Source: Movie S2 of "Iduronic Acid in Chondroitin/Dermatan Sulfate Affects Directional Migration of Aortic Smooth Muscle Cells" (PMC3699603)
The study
The authors culture smooth muscle cells from the aortas of wild-type mice and of mice lacking DS-epi1, the main enzyme that makes iduronic acid in the chondroitin/dermatan sulfate sugar chains of these cells. They ask whether iduronic acid matters for cell shape, adhesion, cytoskeleton and migration.

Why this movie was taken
It is the mutant (DS-epi1−/−) half of a pair; a separate movie shows wild-type cells. Cells were grown in a chamber slide, kept in low serum (0.1%), scratched to make a cell-free area, and filmed on an inverted microscope at 37°C and 5% CO2. The image is a single greyscale transmitted-light panel with no fluorescent marker. Images were taken every 10 min; this movie covers 15 h after the scratch (91 frames). No scale bar or clock is shown. The paper does not say where the scratch lies in this movie; the empty upper part of the first frame is presumably the scratched area.

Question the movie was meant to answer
How do individual cells lacking DS-epi1 move and change shape after a scratch, and in which directions do they travel relative to it?

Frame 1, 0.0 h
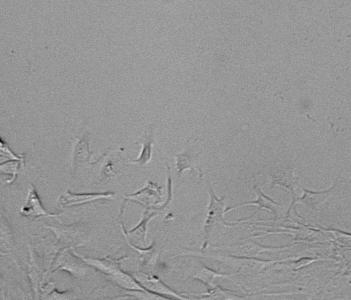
These are aortic smooth muscle cells that have left their contractile role in the vessel wall for the crawling habit they adopt in culture. Such a cell normally moves by pushing out an actin-driven lamellipodium, anchoring it through integrin adhesions, and using myosin to pull the body forward and free the tail. A scratch removes neighbours on one side, which usually polarises edge cells toward the gap. Chondroitin/dermatan sulfate proteoglycans at the cell surface and in the matrix can tune adhesion and growth-factor signalling. Iduronic acid makes their chains more flexible and helps them bind proteins; without DS-epi1, these cells should have very little of it. The low serum limits division, so gap filling should depend mainly on migration.

At the start, the presumed wound is empty, and the cells bordering it form a loose fringe of individuals rather than a sheet. Some are triangular or star-shaped with several thin processes, one is a spindle lying roughly parallel to the margin, and a few are so flat that they barely give contrast. Farther back, long cells overlap in bundles. The fringe shows no shared orientation toward the gap, so polarity probably has not been established collectively, although one still frame cannot reveal direction of travel or separate the mutation's effect from scratch damage.

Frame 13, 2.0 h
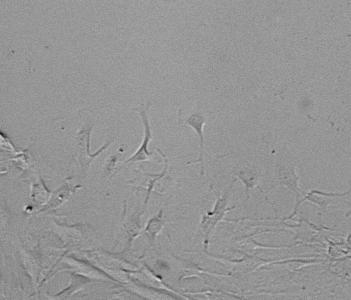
The fringe cells are polarising one by one, each along its own axis, rather than advancing as a front. The clearest migrant starts as a flat, angular cell at the margin and becomes a broad leading fan with a long, thin tail. It moves into the gap by more than its own body length, so protrusion is probably outpacing tail release. Its neighbour extends a long process in the same direction while its body stays nearly in place: protrusion without much net translocation.

The spindle cell instead travels along the margin. Its narrow end draws in mostly between 1.0 and 1.7 h, its body shifts toward the triangular cell, and by 2.0 h it has respread beside that cell on a new diagonal axis. Such shortening suggests adhesion release and myosin-driven contraction. A star-shaped cell also loses a long process, then shifts gapward and sideways. These cells can therefore protrude and detach, but their directions are mixed; without the wild type, that cannot be assigned to iduronic acid loss.

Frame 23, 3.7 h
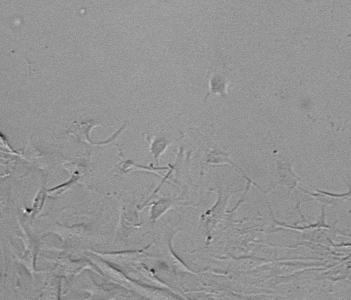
The migrants now show what decides whether a protrusion becomes travel: whether the rear lets go. The lead cell's long tail shortens from 2.3 h and is gone by 2.8 h, probably as rear adhesions fail under myosin tension. The cell briefly spreads sideways, rebuilds a gapward front and has become compact by 3.7 h, farther into the wound and slightly to one side.

Its neighbour does the reverse. The gapward process thins, then disappears between 3.3 and 3.7 h while the body hardly advances, so that protrusion was not stabilised. A star-shaped cell farther along the fringe moves obliquely, partly along the margin, drawing out a thin tail behind it.

Two touching cells behind the fringe stay flat until 3.3 h, then narrow sharply within about 20 min, suggesting contraction with loss of edge adhesion. Cells lacking DS-epi1 therefore can release adhesions and turn, but only the lead cell has travelled far into the gap.

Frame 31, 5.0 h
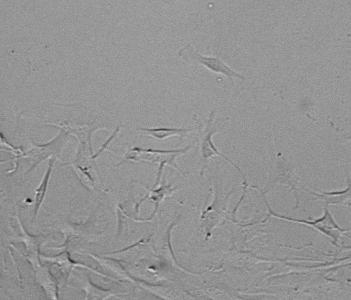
The cells are mostly rebuilding their polarity rather than covering ground. The lead cell leaves its compact state by 4.2 h and stretches into a spindle, with a thin front on one side and a new tail opposite. That axis is oblique to the margin, so its body gains only a modest distance.

The two touching cells part between 4.3 and 4.5 h. One becomes a smooth spindle; the other nearly rounds up, then re-elongates by 4.8 h on an axis almost perpendicular to its old one. No second daughter appears, so this looks like contraction and respreading rather than division. Contact repulsion could explain it, as could simple adhesion failure under myosin tension.

At the fringe, the lead cell's neighbour, having lost its gapward process, shifts slightly gapward but respreads as a spindle along the margin. The star-shaped cell that had drawn out a tail (the tailed cell from here on) pushes a new process into the gap while that long tail stays anchored, which may limit its advance. Turning and detachment remain intact, but the cells still share no common direction.

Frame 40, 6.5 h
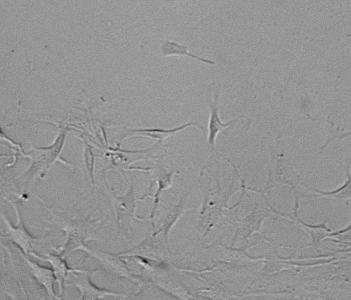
One cell divides: behind the fringe, a star-shaped cell pulls in its arms after 5.0 h, is a single thick, refractile body at 5.2 h and two by 5.3 h, leaving thin strands that look like retraction fibres. The pair starts to flatten from 5.5 h and respreads by 6.0 h. Rounding, cleavage and respreading in that order fit mitosis rather than death; low serum has therefore not fully stopped the cell cycle, and this cell can still detach and re-adhere.

The tailed cell begins moving gapward from about 5.8 h while its tail is still continuous but thinning; by 6.3-6.5 h the tail has parted into a beaded strand and the body has gone more than half its own length. Travel thus starts before the tail visibly parts, so the rear adhesion was yielding rather than acting as a strict lock. The left-hand spindle also advances, inchworm-fashion: it shortens until 5.7 h, then stretches under or over a flat cell, and a faint lamella reaches into the gap ahead of this group by about 6 h. The lead cell withdraws its front by 5.5 h and rebuilds a fan from 6.0 h, but travels mainly along the margin. Motility is intact in these cells; shared direction remains weak.

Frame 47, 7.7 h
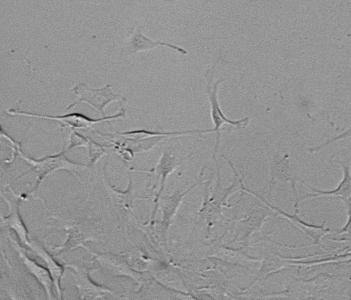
The cells show front and rear working together in the lead cell and only loosely coupled in others. The lead cell glides steadily: its fan and tail tip travel almost the same distance, so rear adhesions are probably releasing as fast as new ones form ahead. Its path, however, runs mainly along the margin, with only a slight gapward drift.

The tailed cell lengthens its gapward process and thickens a side arm, and its body follows by about half its own length. The margin spindle, which is the lead cell's former neighbour, reaches along the margin and appears to touch the tailed cell by about 7.0-7.3 h; neither visibly recoils by 7.7 h, so contact does not force prompt retraction here.

In the left-hand group, the faint edge reaching into the gap resolves by 7.2-7.5 h into a flat, many-pointed cell. Below it, another cell, flat at 7.5 h, is a thick, high-contrast spindle by 7.7 h, suggesting abrupt contraction and loss of lateral adhesion; early mitotic rounding is possible. Behind, a cell's edges bow inward between anchored points, as expected under myosin tension, and a small spindle withdraws its rearward tail after 7.5 h.

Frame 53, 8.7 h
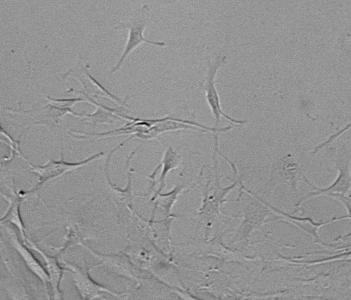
The thick spindle in the left-hand group is dividing, so early mitotic rounding is the better reading of its change at 7.7 h than simple contraction. It domes up by 7.8 h, still tethered by thin strands, and becomes two refractile bodies by 8.0 h. These flatten from 8.3 h and merge visually with the flat cell ahead, so I cannot assign every new process to a daughter. Chromosomes are not resolved, but the sequence fits division and respreading without DS-epi1.

Below it, a small cell pulls in its rearward side from 7.8 h and crowds against the margin spindle, while an arm that seemed to reach it ends free by 8.7 h.

The lead cell's steady glide stops: a new process grows back toward the margin from 8.0 h while its old tail shortens, leaving it three-pointed and only slightly farther gapward. The tailed cell's body keeps moving up into its gapward process, again by more than half its length, so that protrusion is being converted to travel, although thin rear strands persist.

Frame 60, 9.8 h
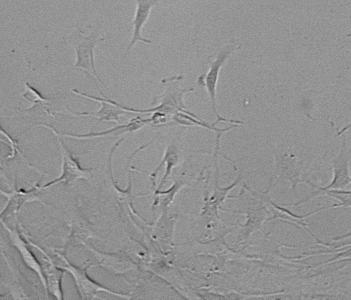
The fringe is now dispersing: more cells convert polarity into travel, and several do so toward the gap. The lead cell resolves its three-pointed state in favour of the gap. Its side arm shortens, and the process it had grown back toward the margin trails as a tail and follows the body, so its front is leaving view by 9.8 h.

In the left-hand group, a flat cell opens a fan by 9.0-9.3 h and glides gapward on a thinning tail, while a compact cell separates along the margin in the other direction. These may include the recent daughters, but their identities were lost when they flattened. From 9.0-9.3 h a broad gapward lamella rises from the bundle that contains the margin spindle; the outlines overlap, so its owner is unclear.

Behind them, a cell withdraws its arm by 9.5-9.7 h, contracts, then extends a process toward the tip of the bundle, so it re-polarises by about a right angle. The tailed cell advances by nearly a full body length, its fastest stretch so far, and grows a small side lobe. Its rear strands stay fixed and simply lengthen, so a held rear does not prevent travel here.

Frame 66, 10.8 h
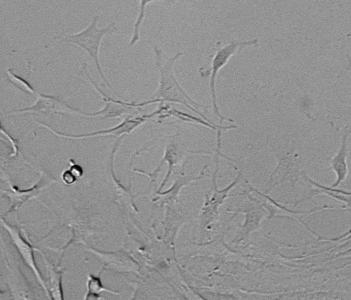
Two more cells divide, each passing from spread to rounded to paired. Behind the left-hand group, the cell that had just re-polarised loses its side arm by 10.3 h, rounds up at 10.5 h on one tether, is a smooth sphere at 10.7 h and two equal bodies at 10.8 h. A cell farther back is still spread at 10.0 h, rounded at 10.2 h and paired at 10.3 h; at least one daughter is putting out processes by 10.8 h, which argues against apoptosis. Cleavage follows rounding so fast that these cells probably stay attached through early mitosis. Adhesion disassembly, cortical contraction and re-adhesion thus work without DS-epi1, and division is not negligible in low serum.

At the fringe, the flat left-hand cell keeps advancing gapward, splaying its front into several points. The bundle's gapward lamella grows tall and two-horned, mostly after 10.3 h. The tailed cell swings its front toward the margin's direction yet still carries its body more than half a length gapward; its rear end stays where it was, so its tail is drawn out longer and thinner.

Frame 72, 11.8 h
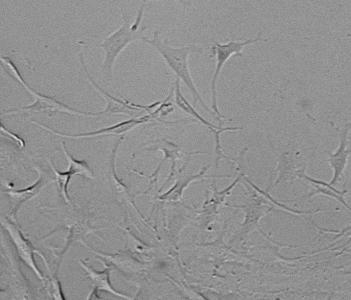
The latest division finishes as respreading. The two daughters stay round until 11.2 h, then flatten from 11.3 h and send out pointed arms mainly away from each other. By 11.8 h they are angular cells still touching at a narrow junction. Re-adhesion thus takes about half an hour once begun, probably through new actin protrusions and integrin contacts. Farther back, the other recently divided area is also flattening and extending processes.

At the fringe, the two-horned lamella narrows at its base from 11.3 h, and by 11.7-11.8 h it is a separate cell body with its own long tail, so it belonged to a cell leaving the bundle. The rest of that bundle also opens, as a slender cell separates from its long left part.

The flat left-hand cell turns along the margin and reaches the trailing process of the departing cell, probably the lead cell, while shortening its own tail. The tailed cell broadens its front and slows, moving only a fraction of its length; its stretched rear still holds. Cells keep dispersing, without a common heading.

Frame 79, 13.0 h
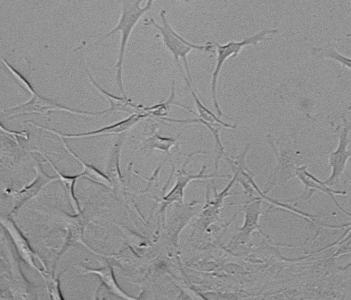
The two daughters now diverge in behaviour. One becomes a tapered spindle and crawls along the margin, away from its sister, paying out a long thin tail; the other stays put, with three arms and a lower arm that lengthens and flares at its tip. A thin contact still joins them at 13.0 h. A newly divided cell thus regains polarity within about two hours, but not necessarily toward the gap.

At the fringe, the flat left-hand cell extends at both ends: its body slides gapward while its rear process reaches back to the bundle by 12.7-12.8 h. The cell that left the bundle touches the tailed cell with a side arm from about 12.3 h, near the small lobe there, then narrows its broad front and shifts slightly gapward. Contact could have triggered that narrowing, but so could the cell's own contraction, and the arm stays attached. The tailed cell lengthens its front along the margin, but its body has stopped, with the rear still held. The slender cell shifts its body away from the gap, while another enters the open area from the side. Headings remain mixed.

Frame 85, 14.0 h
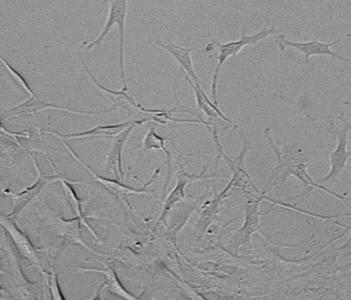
The cell that left the bundle divides in the gap, so its narrowing by 13.0 h was more likely early mitotic retraction than a response to contact. It draws into a tailed pear by 13.2 h and a sphere by 13.3 h. Two round bodies lie along its old tail by 13.5 h, as expected if retraction fibres helped orient the spindle. Both flatten by 13.7 h, faster than the previous pair. One daughter fans gapward; the other follows the tail line backward. The side arm breaks by 13.5 h, leaving the small rounded body already at its tip beside the tailed cell. The tailed cell's rear tip draws in, but its body barely moves.

The older sisters lose their visible contact: one keeps crawling along the margin, while the other extends and shifts away from the gap.

The flat left-hand cell slides farther gapward, but its tail tip stays near the bundle and the tail only thins, while a second process grows out sideways and back toward the margin. The entering cell travels along the margin almost to the tailed cell's front. Without DS-epi1, detachment, division and respreading can be quick, but headings still differ.

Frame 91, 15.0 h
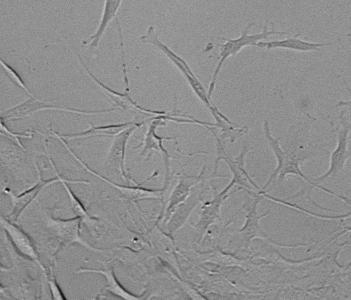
At the end of the recording the cells are still restless, but this last hour brings more remodelling than new ground. The flat left-hand cell keeps gliding gapward; its tail thins to a beaded strand by 15.0 h, its tip still stuck, probably a retraction fibre left as the cell body pulls away, and its second process now trails as the main rear. The newest daughters narrow from 14.3 h into one long spindle outline, so their individual boundaries are lost.

The entering cell slims and slides along the margin until it touches or overlaps the tailed cell's front from about 14.5 h; neither recoils promptly. The tailed cell puts out short spikes, and its rear tip has drawn in further by 14.5 h, yet its body gains no ground toward the gap: freeing the rear is not enough to make it move.

Behind, the older sister travelling along the margin drops a side arm, leaving a small remnant, while a spindle heading away from the gap pulls in its front process mostly after 14.7 h. Another cell shifts its mass into a gapward process.

Without DS-epi1, then, these cells polarise, detach and divide, but over 15 h their headings stay mixed; assigning that to iduronic acid loss requires the wild-type movie.

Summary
Cultured aortic smooth muscle cells move by extending an actin-driven front, anchoring it and releasing the rear. Here, without DS-epi1, each cell ran that cycle on its own axis, and the presumed wound received scattered individuals rather than a sheet. From 0 to 2 h a lead cell polarised and crossed more than its body length into the gap. It freed its tail by 2.8 h, travelled mainly along the margin from about 6 to 7.7 h, then turned gapward and was leaving view by 9.8 h. Its first neighbour lost its gapward process by 3.7 h and respread along the margin. A second migrant, the tailed cell, moved gapward almost continuously from about 5.8 to 11.8 h, over three body lengths, then stopped. Others contracted, turned or separated. Five apparent divisions (about 5.3, 8.0, 10.3, 10.8 and 13.5 h) interrupted migration, and the clearest daughters respread and crawled again. By 15 h cells and their processes covered roughly a third of the visible gap, through migration and some division. Adhesion and myosin roles are inferred from shape.

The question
Partly answered. Cells lacking DS-epi1 move singly, switching between fans, spindles and branched forms, and turning often. Some travel gapward (lead cell, 0-3.7 h; tailed cell, 5.8-11.8 h; flat left-hand cell, 9.3-15 h), others along the margin (lead cell, 6-7.7 h; one daughter, 11.8-13 h), and a few away from the gap (slender cell by 13.0 h). In the wild-type companion movie, cells in the gap end up mostly elongated across it: at 14-15 h about 55% of oriented edges lie within 30 degrees of the gap direction and 17% within 30 degrees of the margin. In the mutant these are about 20% and 46%. Weaker gapward alignment without DS-epi1 is therefore supported, but from one field per genotype, and edge orientation is not direction of travel. Only one presumed wound edge is visible and some identities were lost. Iduronic acid as the cause needs replicate tracks and rescue.

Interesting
1. *Division in 0.1% serum.* Cells may have entered the cycle before starvation, or autocrine factors may sustain it. I am confident for 5.3, 10.3, 10.8 and 13.5 h, less so for 8.0 h, whose daughters merged with other cells. No comparable refractile pair was found in the wild-type movie, but one field each proves nothing. Test with EdU pulses and a DNA or histone label in both genotypes, with division blocked to isolate migration.

2. *A held rear need not stop travel.* The tailed cell began moving before its first tail parted (6.3-6.5 h). It advanced about two body lengths from 8.7 to 11.8 h with its rear fixed and its tail stretching; when that tail shortened (13-14.5 h), the body gained no ground. Front strength, or how easily the tail stretches, may matter more than rear release. Confidence is moderate, from one cell. Test by imaging paxillin, cutting tails with a laser, inhibiting myosin, and adding dermatan sulfate or re-expressing DS-epi1.

3. *Mother-cell geometry may guide daughters.* At 13.5 h the pair lay along the old tail, and one daughter followed it. In other cells, edge retraction during rounding correlates with the spindle axis (PMC4910015). This is one example, so confidence is low. Test on micropatterned lines with labelled membrane and spindle, comparing genotypes.

